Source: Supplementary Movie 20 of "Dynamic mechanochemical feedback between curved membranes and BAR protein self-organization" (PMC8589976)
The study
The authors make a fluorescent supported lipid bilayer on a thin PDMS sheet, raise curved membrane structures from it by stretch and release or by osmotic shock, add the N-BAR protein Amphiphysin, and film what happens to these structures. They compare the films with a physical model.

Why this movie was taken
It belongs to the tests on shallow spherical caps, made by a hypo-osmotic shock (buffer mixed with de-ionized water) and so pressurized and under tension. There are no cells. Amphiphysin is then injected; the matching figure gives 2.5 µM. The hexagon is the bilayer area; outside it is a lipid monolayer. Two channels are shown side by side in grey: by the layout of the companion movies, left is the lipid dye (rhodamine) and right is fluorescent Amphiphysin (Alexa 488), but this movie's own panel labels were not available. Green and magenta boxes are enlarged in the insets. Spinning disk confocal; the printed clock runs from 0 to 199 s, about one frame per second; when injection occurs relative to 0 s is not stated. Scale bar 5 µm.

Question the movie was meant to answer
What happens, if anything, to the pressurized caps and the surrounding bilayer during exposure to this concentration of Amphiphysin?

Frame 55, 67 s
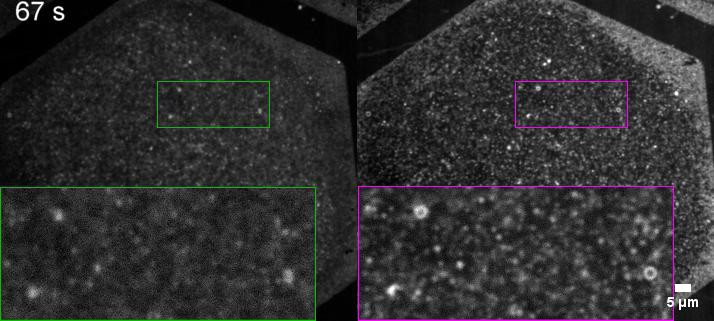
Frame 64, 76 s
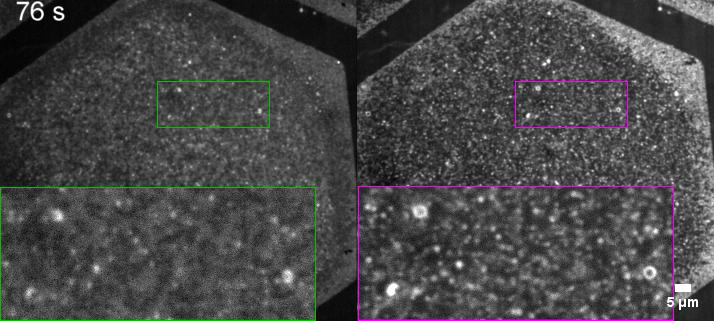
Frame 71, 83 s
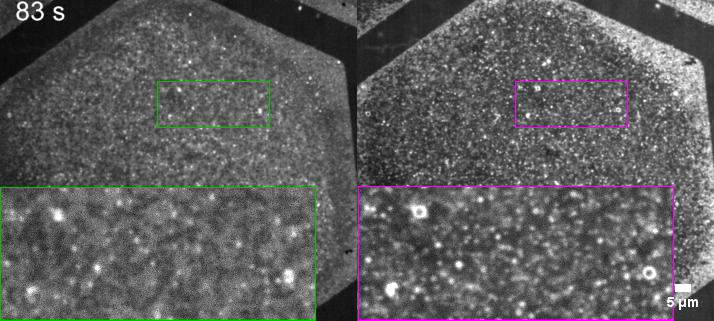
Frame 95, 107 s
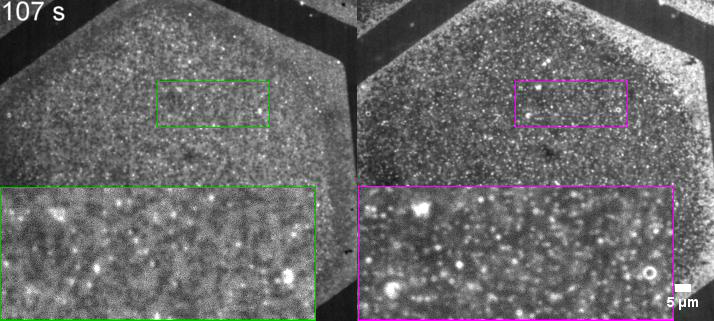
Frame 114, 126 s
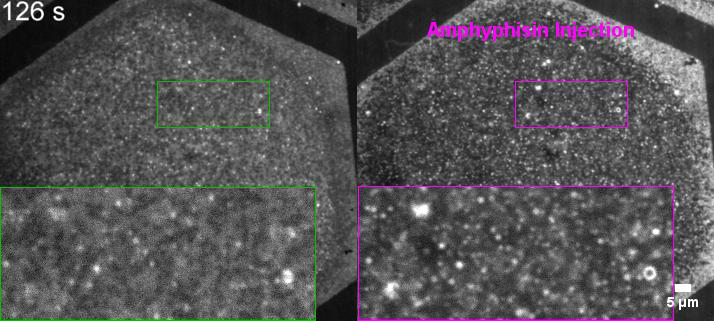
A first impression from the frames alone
Collapsed caps keep strong Amphiphysin while lipid signal fades at two of three sites. Seen: after collapse the lower-left lipid spot becomes hard to distinguish and the upper-left one spreads into a weak patch, although the Amphiphysin bodies stay among the brightest objects. The right-hand site keeps clear lipid. Nearby bilayer serves as an internal reference, so uniform bleaching does not explain the difference. Inference: membrane may drain back into the bilayer and leave a dense protein patch, the coat may exclude or quench the dye, or the collapsed membrane may leave the focal plane. Two kinds of end state may exist: membrane retained and membrane mostly lost.

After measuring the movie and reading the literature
One of four burst membrane domes loses lipid
When four small pressurised membrane domes burst under a high dose of the curvature protein Amphiphysin, all four kept a bright protein body, but only one clearly lost lipid signal (about a third); a second mostly spread out, and two kept theirs.

Limits first: whether lipid really left the lower-left site cannot be tested here, because there is one focal plane, one dye and no second collapse movie. Clear lipid loss is seen at 1 of 4 caps, not at two of three.

Pressurised caps burst in this film as Amphiphysin is raised to 3 and then 5 µM. Four resolvable caps turn from protein rings into filled bodies, and all four stay bright in protein.

At the lower-left cap lipid drops in the same step as the collapse, 286 to 176 units between frames 55 and 56, while two intact caps barely change. Referenced to the intact right cap, lipid is 0.71 at once and about 0.65 by frames 71-82, with protein unchanged or slightly up. None of 14 uncollapsed lipid spots fell as far, and the drop persists when frames of equal bilayer brightness are compared: the lower-left to right ratio goes from 0.80 to 0.57 while the upper-left to right ratio stays at 0.89. That signal loss is real; it is about a third, not a disappearance.

The upper-left cap loses its tight peak (0.78) but not its lipid in a wide circle (1.00), so across its collapse it mainly spreads, with a slower relative decline over the film. The right cap shows little change of its own, and the fourth cap none. 

The first reader relied on nearby bilayer as reference. Focus alone more than doubled the contrast of an intact cap, so intact caps are the better control. In Movie 19, at 1 µM, two measured caps stay rings and keep their lipid.

The likeliest reading is ordinary: the cap tears, part of one dome flattens or retracts, and a crumpled coated remnant stays. A lower-lying body could mimic loss. Quenching by a dense coat is also open: the final protein-to-lipid ratio ranks the three inset caps in the same order as their tight lipid loss, which counts against my reading, although that ratio rises by itself when lipid falls. Drainage from under a cohesive coat is inference from one cap. 'Two end states' is not established.

The source reports tearing and collapse, and Fig. 3f prints what match the upper-left and lower-left caps, with the faint lipid visible. It does not discuss the mismatch in the passages read. The nearest outside paper opened describes lysis of BAR-scaffolded tubes. What remains new is a small measured footnote on one cap; a z-stack or bleaching test would decide it.

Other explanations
1. Height and geometry, lipid conserved (about 25%). For: contrast more than doubles with focus; protein shows rings where lipid shows filled spots, so the channels may not sample the same height. Against: loss persists at matched bilayer level and LL protein does not fall. Matched overall focus does not exclude a change in height of this one body.
2. Dye exclusion or quenching under a dense coat (about 15%, raised from my first draft). For: protein-to-lipid (r 9, display units) ends highest at LL (3.38), then UL (2.79), then R (1.52), the same order as the tight-circle lipid loss; my earlier statement that R was as heavily coated as LL was wrong in ratio terms. Against: the ratio rises automatically when lipid falls; UL had the highest ratio before LL collapsed (1.76 against 1.41) without losing lipid; the fourth cap gains 1.6-1.7-fold protein with no lipid drop.
3. Whole-field bleaching, display scaling or random spot drift (under 3% for the LL step): 0 of 14 control spots fell as far. These may feed slow declines shared by all caps.
4. Two distinct end states, as a classification (about 7%): 1 loses, 1 spreads, 2 retain; four caps cannot separate classes from a continuum.

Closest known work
Nearest opened: PMC8589976 (source; passages and Figs 1, 3): same caps, same collapse. Left as new: a measured lipid drop with protein retained at 1 of 4 caps.
PMC5576516 (opened, passages): endophilin scaffolds on pulled tubes raise tension to lysis and hinder lipid flow. Same: BAR coat plus membrane lysis. Differs: pulled tubes, not domes; no lipid-poor remnant in the passages read.
PMC11799418 (opened, passages): endophilin B1 permeabilises charged liposomes. Same: BAR protein breaches charged bilayers. Differs: bulk leakage assay.
PMC3465558 (search abstract only, not opened): BAR scaffolds including amphiphysin limit helix-driven fission.
The Staykova/Stone work on cap lysis is cited in the peer review file; searches did not find it.

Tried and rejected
Bilayer as only reference: rejected, focus changes its ratio to intact caps. Whole-field bleaching or random spot loss as cause of the LL step: rejected by intact caps and 0 of 14 control spots. Overall focus shift as cause of the LL step: rejected by matched-level frames. Duplicate frames: none (minimum consecutive difference 8 grey levels). Swapped channels: rejected by legend. Lipid saturation: absent at LL apart from a small share (3%) in frames 1-18. Strict tie of each collapse to a marked injection: not supported; UL collapses between them and the fourth cap at the edge of the second. Lipid loss at two of three sites: narrowed to 1 of 4 caps. My own first argument that all bodies carry equal coat density: withdrawn.

